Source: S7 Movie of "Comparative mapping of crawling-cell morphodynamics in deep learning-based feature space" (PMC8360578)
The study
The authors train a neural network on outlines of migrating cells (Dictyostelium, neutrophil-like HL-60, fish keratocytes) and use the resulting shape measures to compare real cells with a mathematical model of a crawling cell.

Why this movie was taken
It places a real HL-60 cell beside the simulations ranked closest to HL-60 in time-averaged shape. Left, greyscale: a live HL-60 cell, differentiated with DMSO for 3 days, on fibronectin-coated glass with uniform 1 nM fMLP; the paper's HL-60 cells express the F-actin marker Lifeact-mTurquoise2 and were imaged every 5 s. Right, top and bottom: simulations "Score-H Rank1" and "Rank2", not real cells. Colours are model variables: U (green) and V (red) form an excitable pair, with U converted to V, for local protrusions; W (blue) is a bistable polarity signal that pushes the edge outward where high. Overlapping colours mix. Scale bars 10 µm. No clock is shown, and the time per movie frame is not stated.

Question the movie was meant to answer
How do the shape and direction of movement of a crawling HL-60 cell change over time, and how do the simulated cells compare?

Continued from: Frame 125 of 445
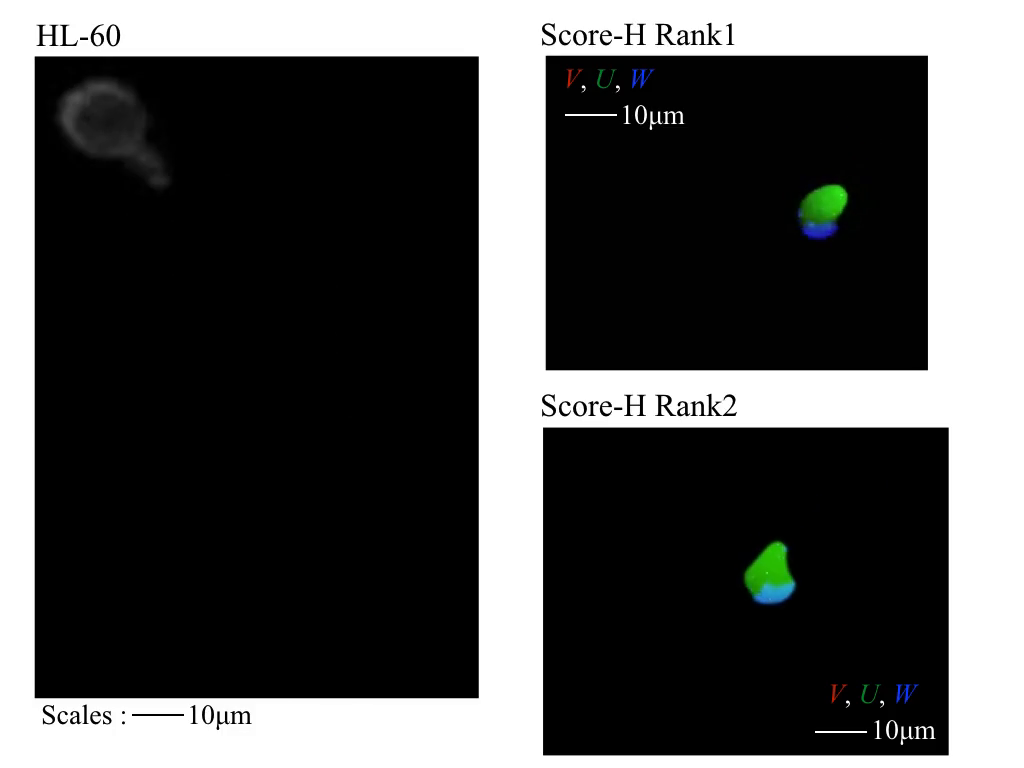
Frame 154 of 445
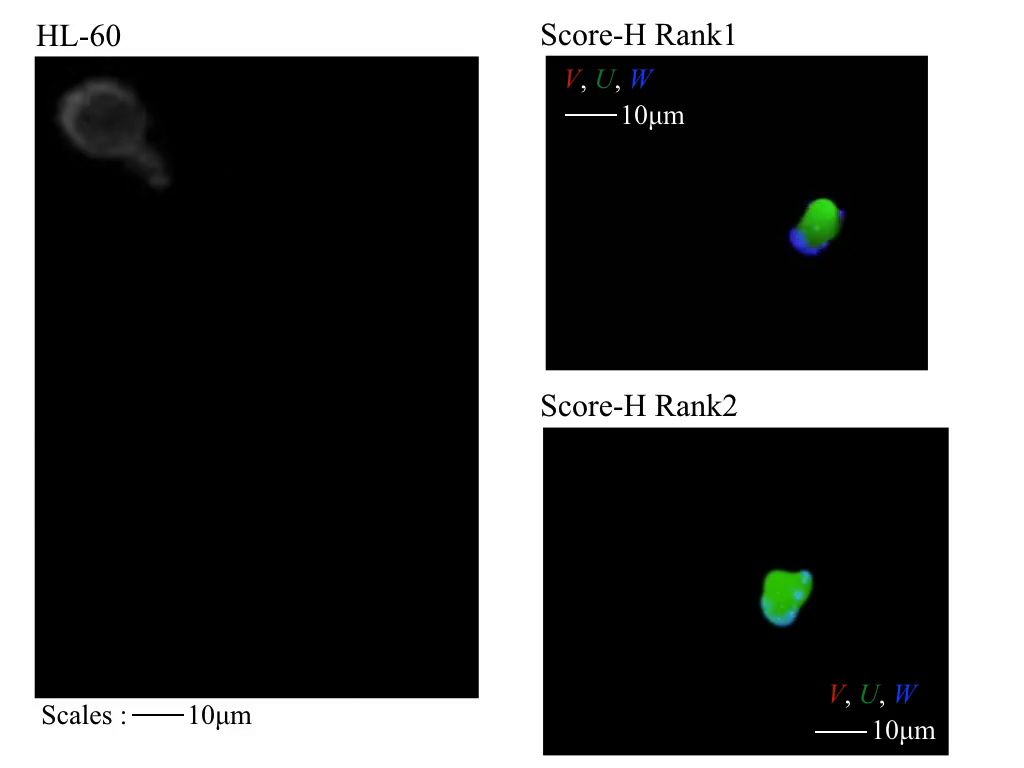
The simulated cells are redistributing their polarity signal, and each front is splitting unequally rather than simply turning. In Rank2, W first spread from the cap up one flank into a crescent, pushing that side out while the pointed rear was drawn in. The crescent then thinned in the middle, leaving a front cap that shifted toward the opposite side and a flank domain that broke into spots around a small corner. The front moved about 4 µm and the rear 5–6 µm, so the body became compact and angular. Probably W stretched too thinly to stay high everywhere, and the flank domain is now losing.

Rank1 followed a similar course: its W cap widened onto both flanks, then split into a larger domain that turns the front and a dwindling flank spot, while the cell crept 2–3 µm.

The HL-60 panel is unchanged, supporting a held final frame; it says nothing further about the living cell.

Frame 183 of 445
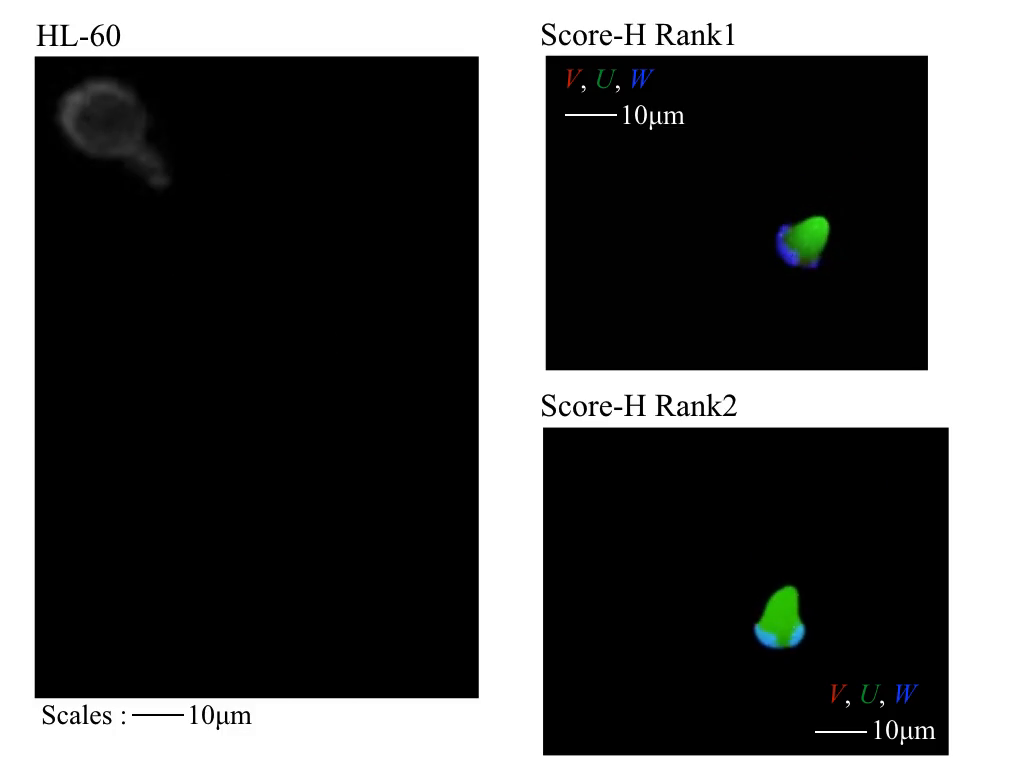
The simulated cells keep going through cycles in which one W domain wins, spreads and then breaks up, so neither holds a fixed front. In Rank2, the flank domain lost as predicted: its spots faded, and the corner was first drawn out into a tip that stayed W-positive, then became part of the rear once W vanished there. One cap led briefly before W crept up the opposite flank and fragmented. W now occupies two front corners with a W-free gap between them, while the rear has straightened into a taper. The front advanced about 4–5 µm and the rear about 3 µm. Competition for limited W could explain the loss, and the renewed split probably reflects the spreading domain becoming unstable.

Rank1 quickly lost its dwindling flank spot. Its main domain then widened around the front, creating two corners and a wedge-shaped body that crept about 3 µm, with U strongest at the rear.

The HL-60 panel remains held, so the living cell offers no matching response.

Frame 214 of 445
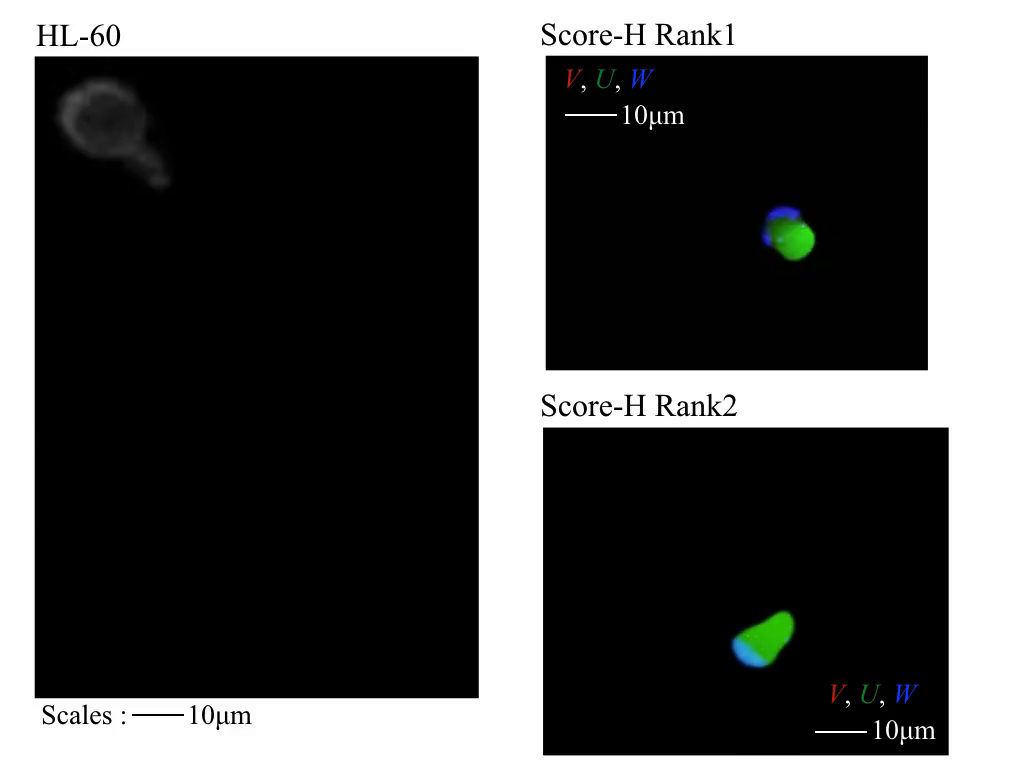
Both simulated cells turn because one of two rival W domains wins, so the direction of each turn is set by which part of the front survives. In Rank2, the split front resolved quickly: one corner kept its W while the other broke into spots and went dark, and a brief W spot at the rear tip vanished with it. The losing corner outlasted its W, then was drawn in as the winning cap spread along the front and compacted. Front and rear each shifted about 5 µm, leaving the body aligned with the new heading. Limited W would explain why the rivals faded as one cap persisted: the summed W signal varied by only about 10% while the number of domains changed. In other conserved polarity models, such a shared pool makes domains compete until one wins [PMC5916526].

Rank1's crescent also split, and its upper domain won, swinging the front by roughly a right angle. The U-rich rear rounded up opposite it. W later spread down the flank and is fragmenting again, leaving a small secondary patch.

The HL-60 panel remains held.

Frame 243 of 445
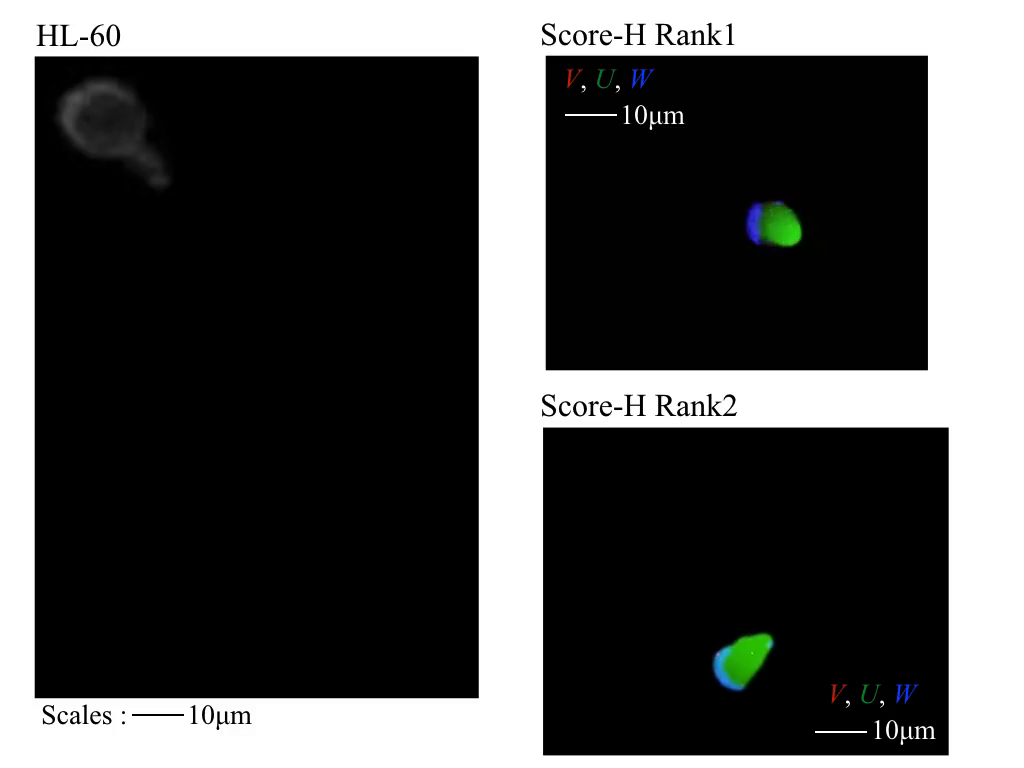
Both simulated cells steer by shifting W along their existing edge, keeping one dominant front rather than starting a new one. In Rank1, W extended from the upper cap around the flank as a crescent. The flank part then persisted while the upper part shrank to a thin remnant, so the front swung back to that side and the cell crept about 3 µm. The flank patch I described as a fragment therefore marked the side that prevailed. V rose early along the flank end of the crescent and later, for a moment, across the whole W front, so the excitable pair can fire over an established front without changing its shape. U stays strongest at the rear.

Rank2 first held a compact cap. Small spots of mixed U and V then flashed across its body, and V rose in its W cap, probably local firing of the excitable pair, but most faded without making lobes. W later climbed one flank to a small corner and became a crescent, while a W spot appeared at the rear tip. Front and rear each moved about 5–6 µm, so the tapered shape persisted.

The HL-60 panel remains held.

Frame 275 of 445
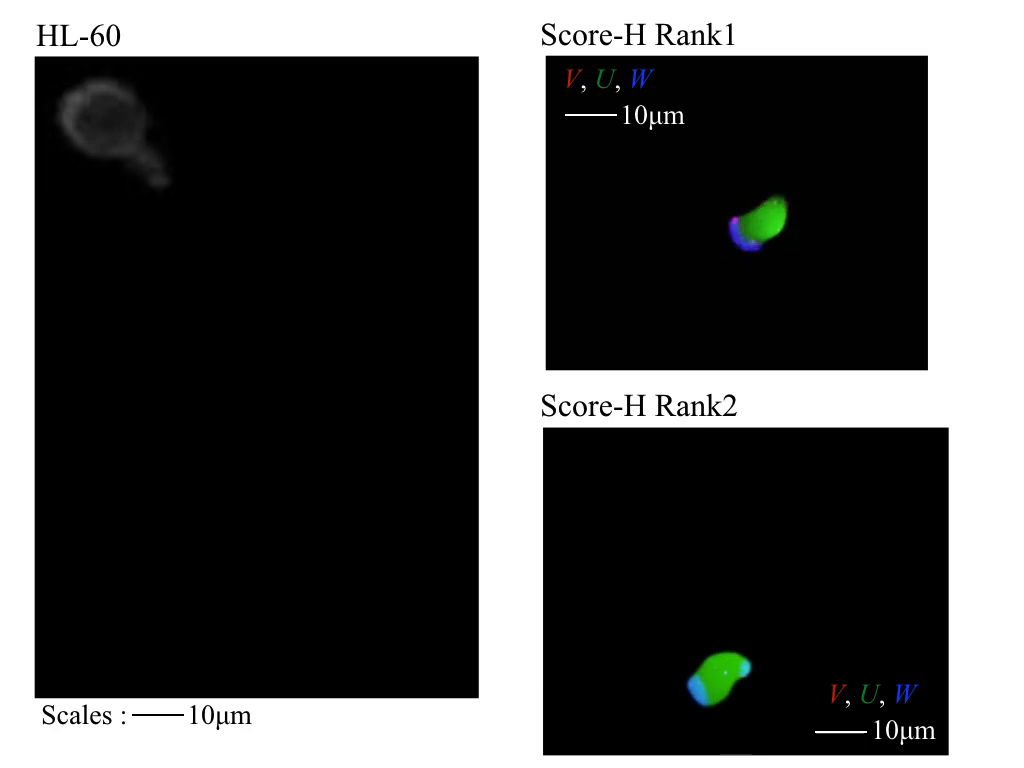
In both simulated cells a second W domain is challenging the front, with opposite outcomes so far. In Rank1, the thin W remnant I took to be fading revived and pushed out a small lobe. It then lost its W as the main cap slid around the other side of the front, and the losing lobe became the U-rich rear. The result is an elongated, bent cell whose front crept 3–4 µm. V flared in both W domains at about the same time, well before the lobe lost its W, so a burst of the excitable pair did not by itself decide the winner. W's history therefore decides which bulge becomes front and which becomes tail.

Rank2's crescent first spread up the flank, squaring off a corner, then withdrew and condensed into one cap that advanced about 6 µm. Meanwhile a W spot returned at the rear tip and, unlike earlier ones, grew into a patch. The tip's retreat slowed and it became a hooked lobe, as expected if W there pushes outward against the main front.

The HL-60 panel remains held.

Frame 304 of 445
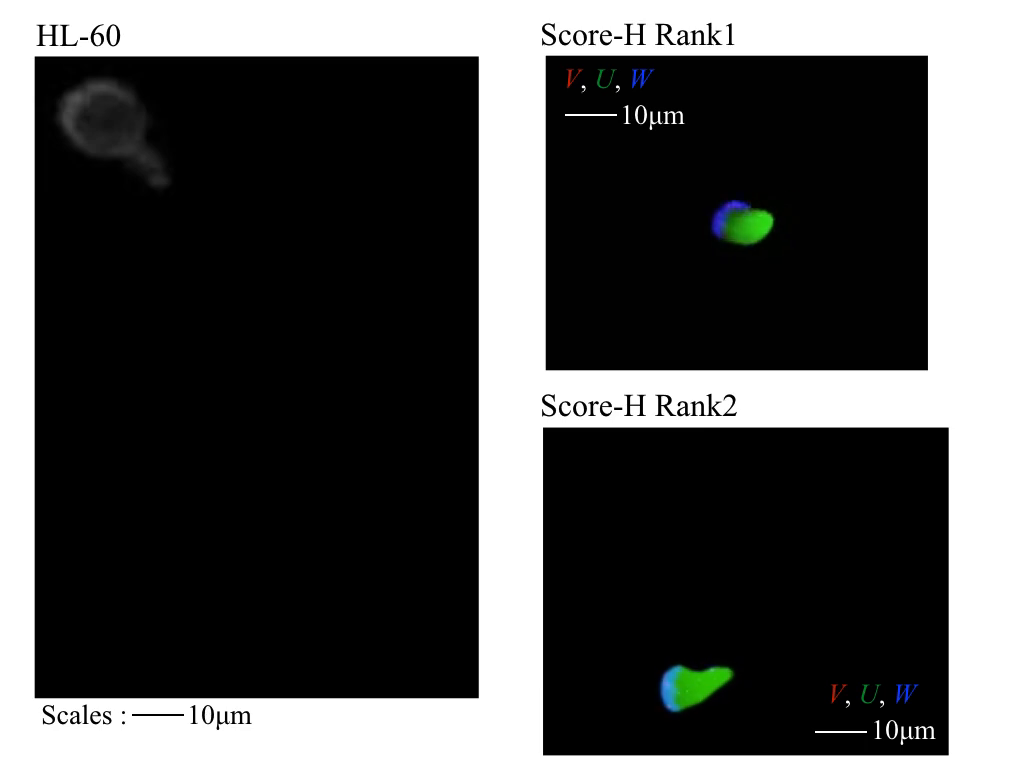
Rank2's rear challenge failed, and its timing supports the idea that W holds an edge out against retraction. While the rear patch stayed W-positive, the tip stopped retreating and was even drawn out slightly as the body stretched and narrowed. Once W disappeared there, the tip rounded off and retracted about 4 µm. A smaller W spot returned to the tip for a few frames but did not stop it, so a brief patch seems too weak to hold the rear. The front cap advanced steadily throughout, about 5 µm in all, so the rival never stalled it. Competition for limited W could favour the larger cap, but the rear patch may simply have become unstable. Brief mixed V–W signals at the front, probably local firing, left no lasting lobe. W later spread along the front, broadening the cell into a wedge with a tapering tail.

Rank1's W moved back around the front, clearing the lower flank and extending over the upper one. The front crept about 3 µm and turned that way, while the U-rich rear swung round and shortened, making the cell more compact.

The HL-60 panel remains held.

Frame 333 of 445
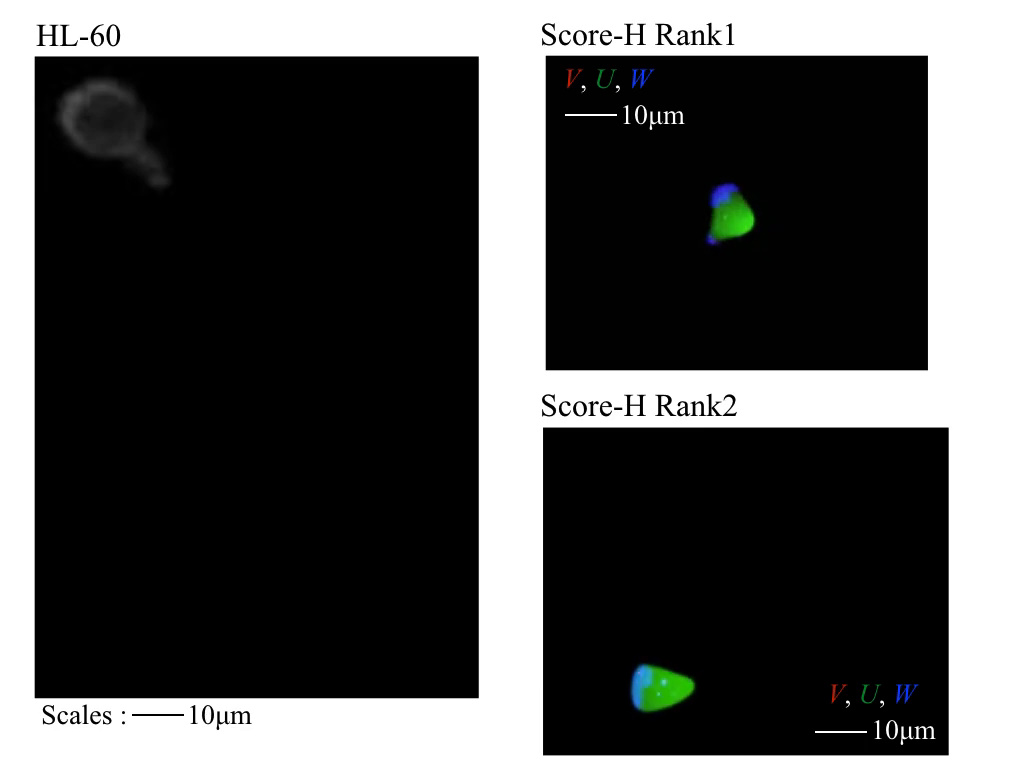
Rank1's W crescent has split, so the cell now has two unequal fronts. The crescent first thinned along the middle of the leading edge. Its upper part then became a compact cap, drawing out a lobe about 3 µm, while its lower end shrank to a small spot on a pointed corner. The edge between them flattened and hardly advanced, as expected if W supplies the outward push. The U-rich rear retracted 3–4 µm, turning the cell into a wedge. The larger domain has usually prevailed, but Rank1 earlier revived a thin W remnant, so the outcome is still open.

Rank2 kept one front and let its rear catch up: the cap advanced about 6 µm and the W-free tip 7–8 µm, swinging in behind the cap as the concave flank filled and the body became a compact cone. W is now thinning toward the lower front. Pale spots inside the body, probably local U–V firing overlapping W, have not produced lobes.

The HL-60 panel remains held.

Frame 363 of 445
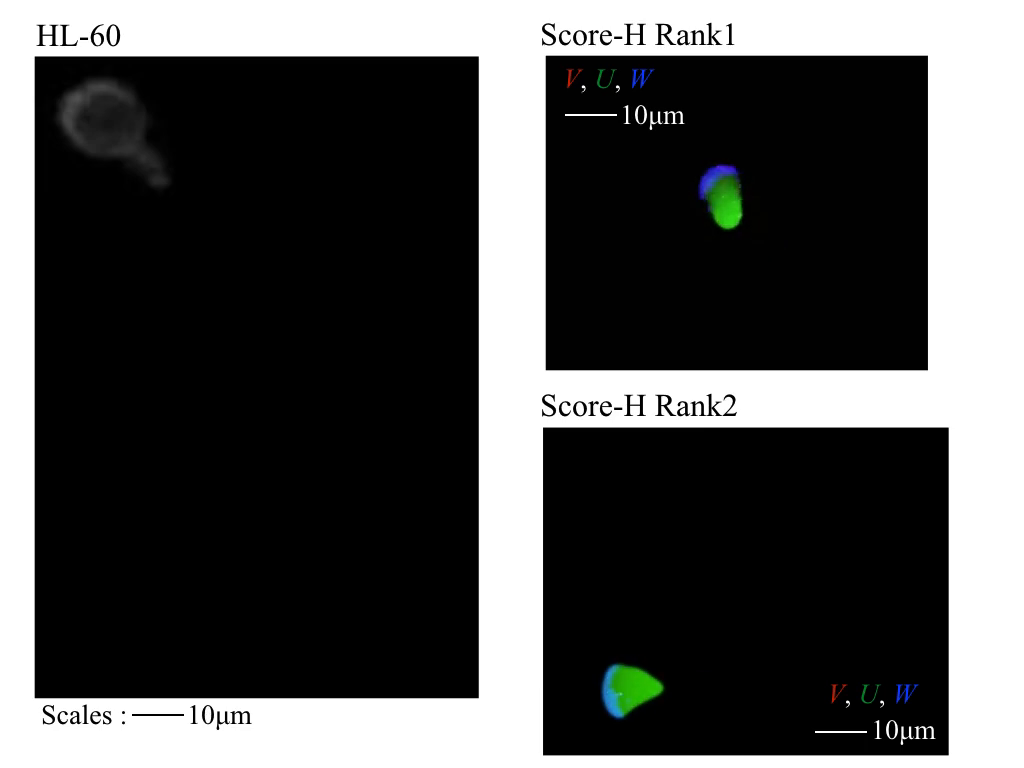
Rank1's split is resolved in favour of the larger W domain, and the whole cell realigns behind it. The small W spot faded early and its pointed corner was then drawn in. The surviving cap advanced about 4 µm and widened around one flank until it overhung a narrower, U-rich body. The rear swung about 5 µm to sit opposite the cap, turning the wedge into a short column. The order, W loss before corner retraction, again fits W holding an edge out. W reaching down the flank may begin another turn.

Rank2 held one front, with cap and tip both moving about 6 µm. The thinning I saw toward the lower front did not lead to a loss there: W now forms a band along the entire front, which broadened. Midway, W patches appeared on both shoulders and one flank bulged, but the patches faded and the bulge smoothed out. A brief domain apparently needs to persist to redirect the cell.

The HL-60 panel remains held.

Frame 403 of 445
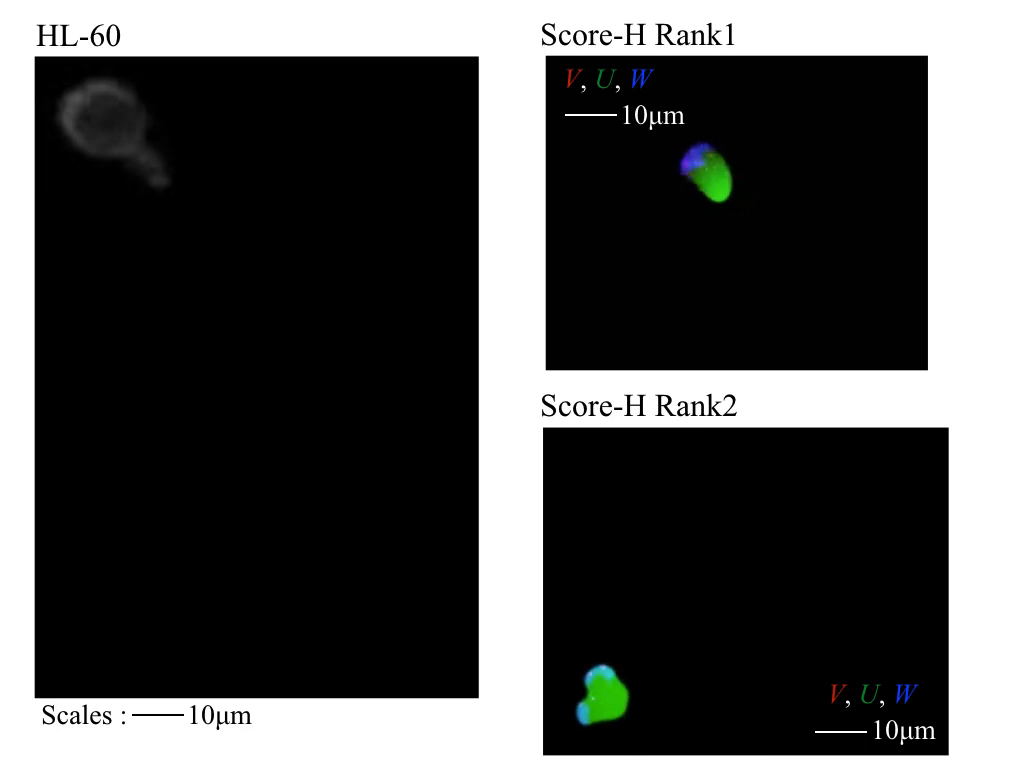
Rank2's polarity has split again, passing through a three-way contest before settling into two fronts. The W band broke early into a large lower domain and a smaller upper one. The upper domain then shrank to a speck while a W patch arose at the rear tip and grew to about a third the size of the lower domain. The tip stopped retreating and was held out as a narrow arm while W persisted there. Once the rear patch vanished, the arm rounded off and retracted, repeating the order seen in the earlier rear challenge. The upper domain regrew as the rear patch was lost and pushed out a rounded lobe, while the lower domain shrank but kept its own lobe about 5 µm ahead. This exchange fits domains drawing on one limited supply of W. The W-poor edge between the lobes became a notch, as expected if W drives the push, so early size does not settle the competition.

Rank1 made the turn suggested last time: W gathered on the flank side of its front, which swung that way and advanced about 5 µm. The U-rich rear followed by a similar distance, leaving a smooth oval.

The HL-60 panel remains held.

